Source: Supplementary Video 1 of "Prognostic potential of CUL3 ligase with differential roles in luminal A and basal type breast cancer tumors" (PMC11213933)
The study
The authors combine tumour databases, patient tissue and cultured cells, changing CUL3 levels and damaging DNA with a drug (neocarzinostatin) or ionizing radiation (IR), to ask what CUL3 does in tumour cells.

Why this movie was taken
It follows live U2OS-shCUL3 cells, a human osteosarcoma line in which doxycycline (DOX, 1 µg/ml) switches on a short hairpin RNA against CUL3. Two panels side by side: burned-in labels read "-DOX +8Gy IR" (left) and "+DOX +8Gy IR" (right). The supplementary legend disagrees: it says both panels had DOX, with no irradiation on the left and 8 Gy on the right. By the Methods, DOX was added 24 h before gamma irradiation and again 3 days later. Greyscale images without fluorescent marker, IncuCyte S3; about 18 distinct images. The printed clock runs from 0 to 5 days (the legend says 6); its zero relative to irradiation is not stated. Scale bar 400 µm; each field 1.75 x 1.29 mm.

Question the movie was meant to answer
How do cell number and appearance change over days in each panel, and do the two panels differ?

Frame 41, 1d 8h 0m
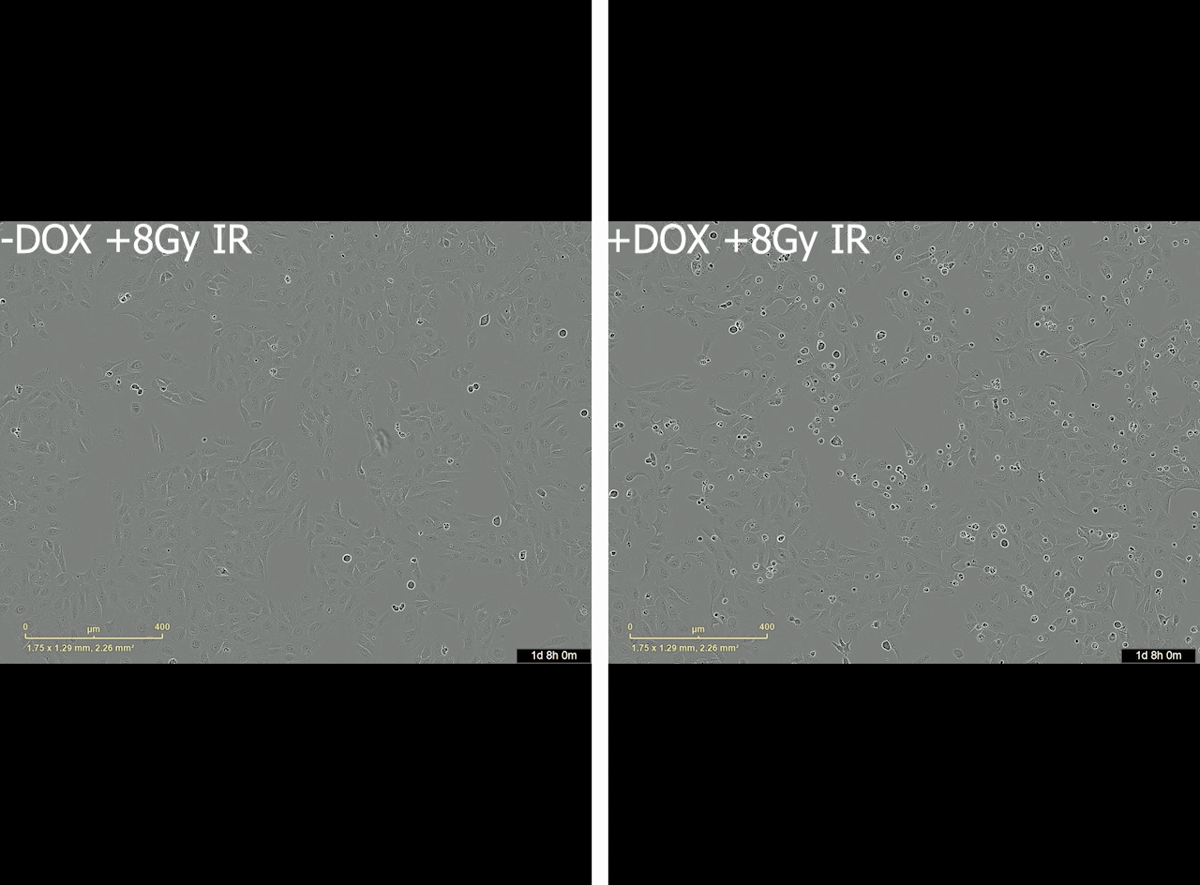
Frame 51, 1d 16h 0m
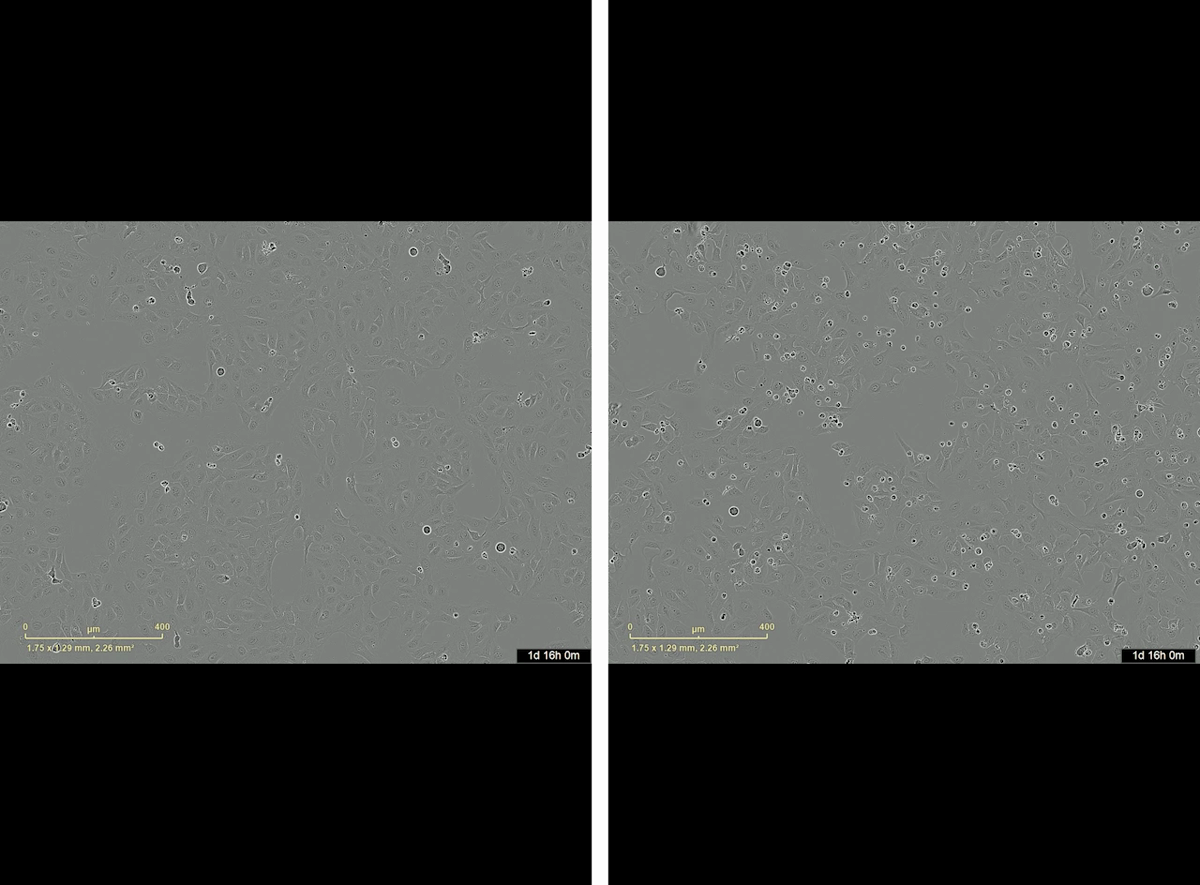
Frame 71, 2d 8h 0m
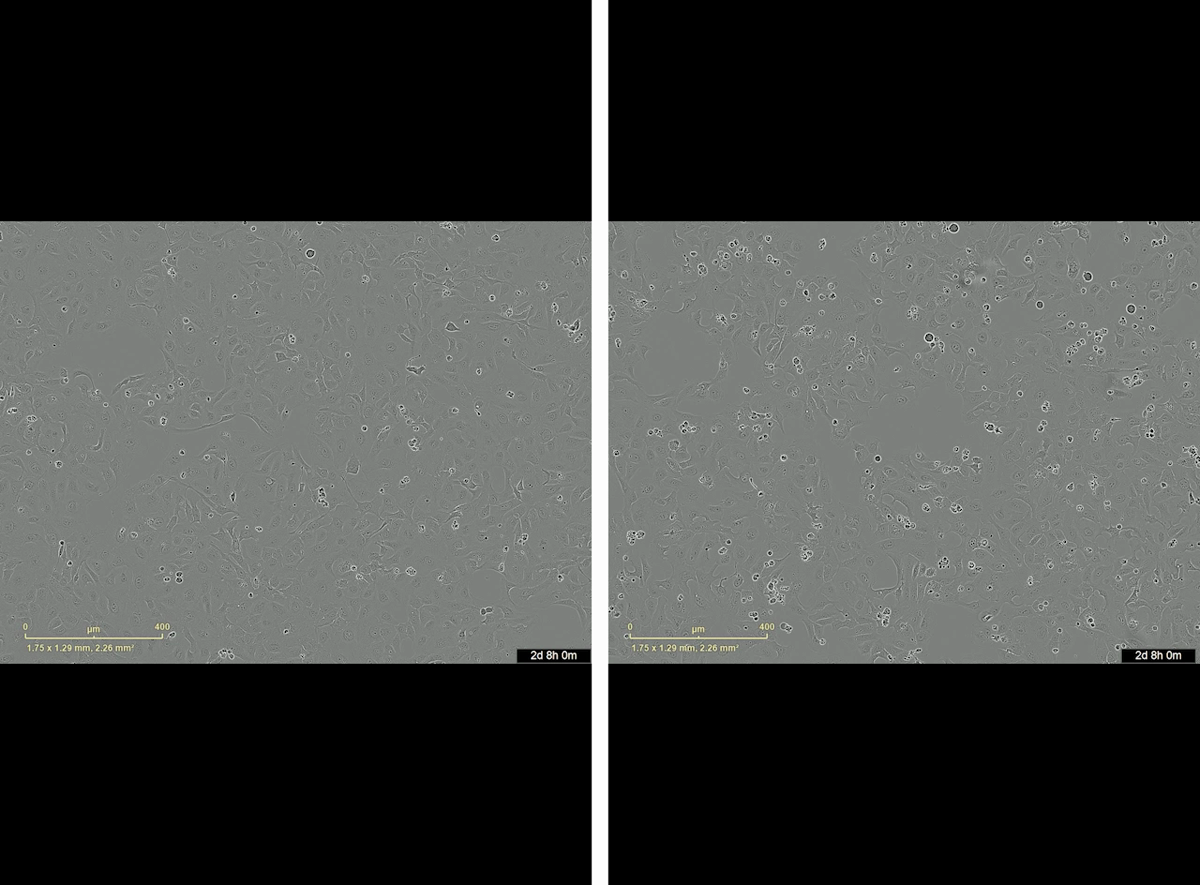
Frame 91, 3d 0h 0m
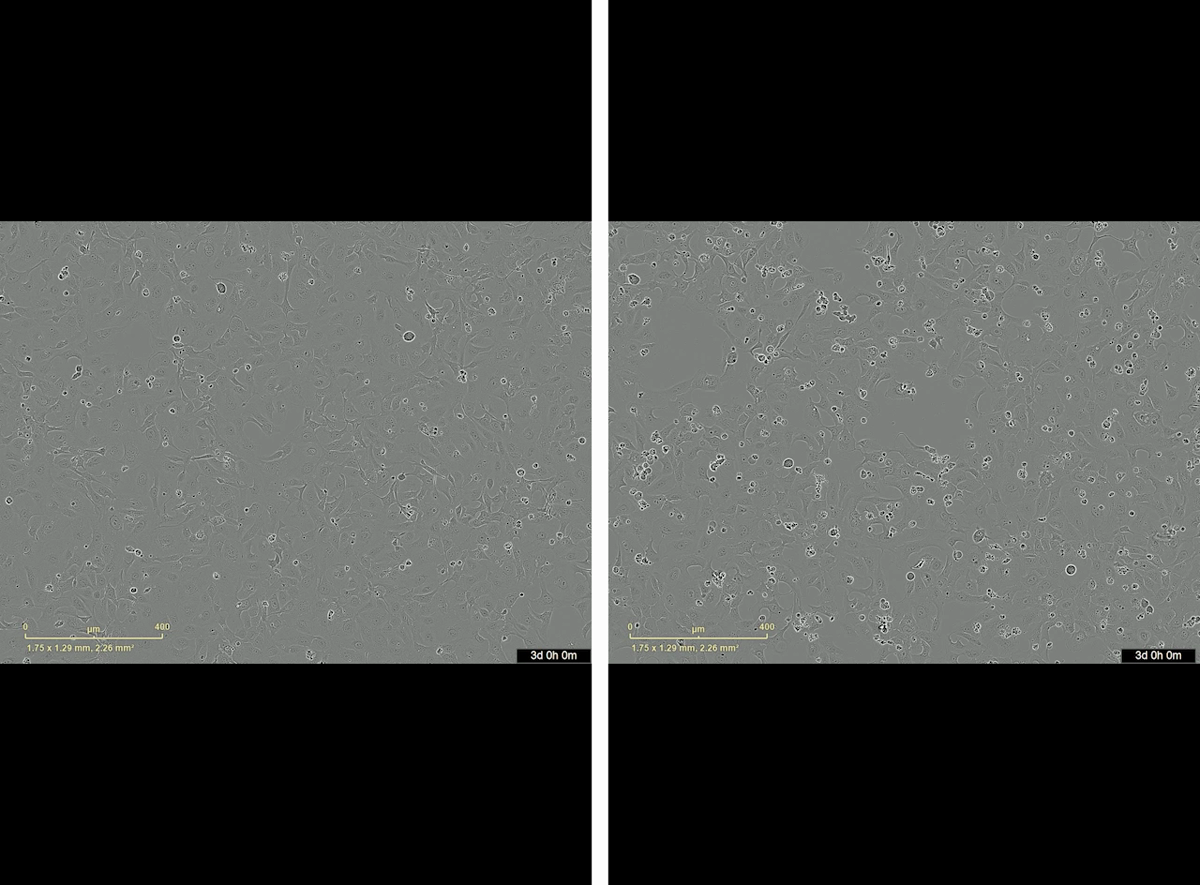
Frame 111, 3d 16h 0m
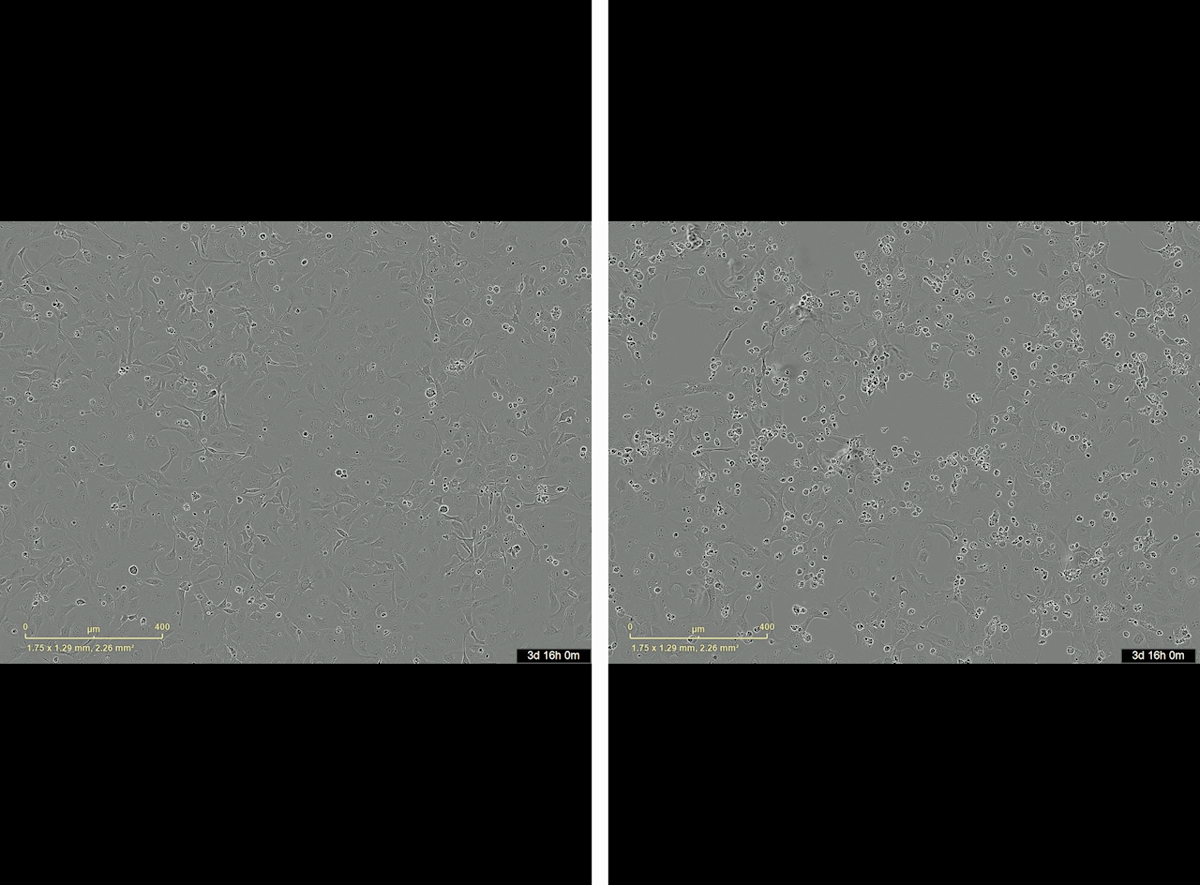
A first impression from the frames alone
Two bursts of rounding about two days apart, with the second near a possible DOX re-addition. Rounded bodies rise sharply at 24-32 h and again at 72-80 h, with a partial dip or change to clumps between. Inference: successive failed divisions could produce two waves. The Methods add DOX again 3 days later, so if clock zero lies near irradiation, the second burst would coincide with fresh drug and a plate disturbance. Knockdown that weakens and is then renewed could pace death. The timing alone cannot decide, and the absence of a similarly strong step in the other panel argues against handling as the only cause.

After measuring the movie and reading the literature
Dead-looking cells accumulate in two jumps
In the one well labelled as CUL3 knockdown plus radiation, small rounded bodies jumped at about 32 and 80 hours, the first time while the attached cell layer was still filling in and the second as it began to collapse, but images 8 hours apart cannot say whether division, drug renewal or plate handling set the timing.

Every test that could assign a cause is missing: no replicate well, DOX-only or control-hairpin well, CUL3 level over time, shifted re-addition or lineage. What follows describes one well.

The movie shows U2OS cells labelled -DOX +8 Gy (left) and +DOX +8 Gy (right), sixteen images 8 h apart. On the right, flat cells first spread and fill in. Between 24 and 32 h small bright rounded bodies appear across the field; the count goes from 112 to 196, up in 11 of 12 tiles. It stays near 200 for about a day, rises again from 64 h and jumps from 250 to 399 between 72 and 80 h, in 12 of 12 tiles. One exponential or a quadratic cannot describe this, but fits the left panel; a cubic with a shoulder comes closer (dispersion about 3), so strict bursts are not proven. The dip is mostly a plateau with clumping, and a count of solid, separate objects barely shows the second step (76 to 86).

The steps are not alike. Through the first, untextured ground goes on shrinking, from 38.6% at 24 h to 22.5% at 72 h. Around the second it turns, reaching 66% at 104 h and 86% at 120 h, when clumps and a few attached cells remain; the turn holds at four of four thresholds. The first step is a minority loss or a gathering of loose bodies; the second opens the collapse. The left panel accumulates bodies gradually and keeps its layer.

What set the timing is untested. Bodies rarely keep their place between images, so counts are a mobile standing population. Both panels show the largest combined shift of the movie between 24 and 32 h, as a reseated plate might give, though jitter is common. Methods add DOX 24 h before irradiation and again '3 days later' without saying from when, so irradiation or re-addition could fall beside either step. The rise before 72 h weakens a re-addition trigger at exactly 72 h. Failed divisions fit the reported G2/M arrest, but most bodies look too small for mitotic cells. The legend and burned-in labels also disagree.

The paper reports an early halt and later loss of viability, not the steps, in the text read; Fig. S3F, which plots this assay, could not be opened in two attempts. Delayed, division-linked death after irradiation is known. I rate this a real single-well pattern of a known kind. Replicate wells with a shifted mock re-addition, a death dye and hourly lineage tracking would decide.

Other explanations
1. Successive failed divisions giving two waves (about 0.2). For: steps 48 h apart; some large rounded cells on the right at 24-32 h; the paper reports G2/M arrest. Against: one interval only, no division followed at 8 h sampling, mostly small bodies, almost no positional continuity. Lineage test cannot be run. Not refuted.

2. DOX re-addition (renewed knockdown, DOX toxicity or medium disturbance) causing step 2 (about 0.15). For: '3 days later' can be clock 72 h if clock 0 is the first DOX or the irradiation. Against: the rise starts by 64-72 h; the Methods do not say from which event the 3 days run; renewed knockdown would hardly act within 8 h (inference). CUL3 protein over time is not in the material opened.

3. Handling or transport of loose bodies (about 0.3 as a contributor). For: bodies are mobile; between 24 and 32 h both panels show the largest combined rigid shift of the movie, (13,11) and (12,17) px, about 52 and 63 um, agreeing between half-fields, as a reseated plate might give; both panels rise at 72->80 h. Against: shifts of several to 18 px are common; at 72->80 h half-fields disagree, so that shift is unknown; the left panel has no rise at 24->32 h, though with few loose bodies to move; gains are spread over tiles rather than one side, and only 4-5% of bodies at either step lie on bare ground.

4. Irradiation itself at clock 24 h (about 0.1). If clock 0 is the first DOX, IR falls at 24 h, just before step 1 and the common shift. No time stamp tests this.

5. A smooth shouldered rise plus scatter (about 0.2). Cubic dispersion 2.5-3.2. Needs replicate wells.

6. Counting artefact (below 0.05). Thresholds, halo area and eye agree. Rivals overlap, so the figures need not sum to one.

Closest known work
Nearest opened outside the source: PMC3130665, gamma-irradiated stem-like glioma cells dying later than 4 days after 5-10 Gy with mitotic catastrophe, depending on proliferation. Same: delayed, division-linked death. Differs: other cells, no CUL3, no two-step rounding. Left as new: only the two-step shape and the still-filling layer at the first step, in one well.

PMC11213933 (opened; source): same cells and movie, early halt then loss of viability; the two steps are not described in the text read.

PMC7684309 (opened; one passage matched): by its abstract, mixed outcomes after IR including mitotic catastrophe; no two-step timing seen.

PMC13082645 (opened; passages): lineages of irradiated MCF7, the kind of tracking test needed; no CUL3 seen.

PMC7352729 (opened): deregulating the CUL3 adaptor SPOP radiosensitises prostate cancer cells through impaired repair; no live timing seen.

PMC5122397 (opened, a check, no CUL3 or mitotic passage matched) and PMC3310880 (abstract only): cullin neddylation inhibitor radiosensitises cancer cells; not CUL3-specific.

PMC4716142 (abstract only): review of Aurora kinase ubiquitination, background.

Ten searches found no two-burst report.

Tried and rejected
Detector artefact: several peak/halo thresholds and two background filters give the same two steps. Duplicate or spliced frames: only the hold. A true trough between bursts: weak, mostly clumping. Quadratic smooth rise: rejected on the right; a cubic is not cleanly rejected. Counting new bodies by position matching: failed, so birth rates cannot be given. Ring-template and solid-object size classes: under-detect (48 ring matches against about 200 bodies at 32 h) and merge clumps; the solid-object count on the right shows the first step (49 to 89) but hardly the second (76 to 86), which I put down to clumping; it is nonetheless a measurement against the second step. Two runs returned nothing and were redone (checks then 20; 39 then 41). Fixing clock zero from mitotic cells: inconclusive by eye. Not runnable here: replicate wells, DOX-only and control hairpin, CUL3 level over time, shifted re-addition, lineage tracking.

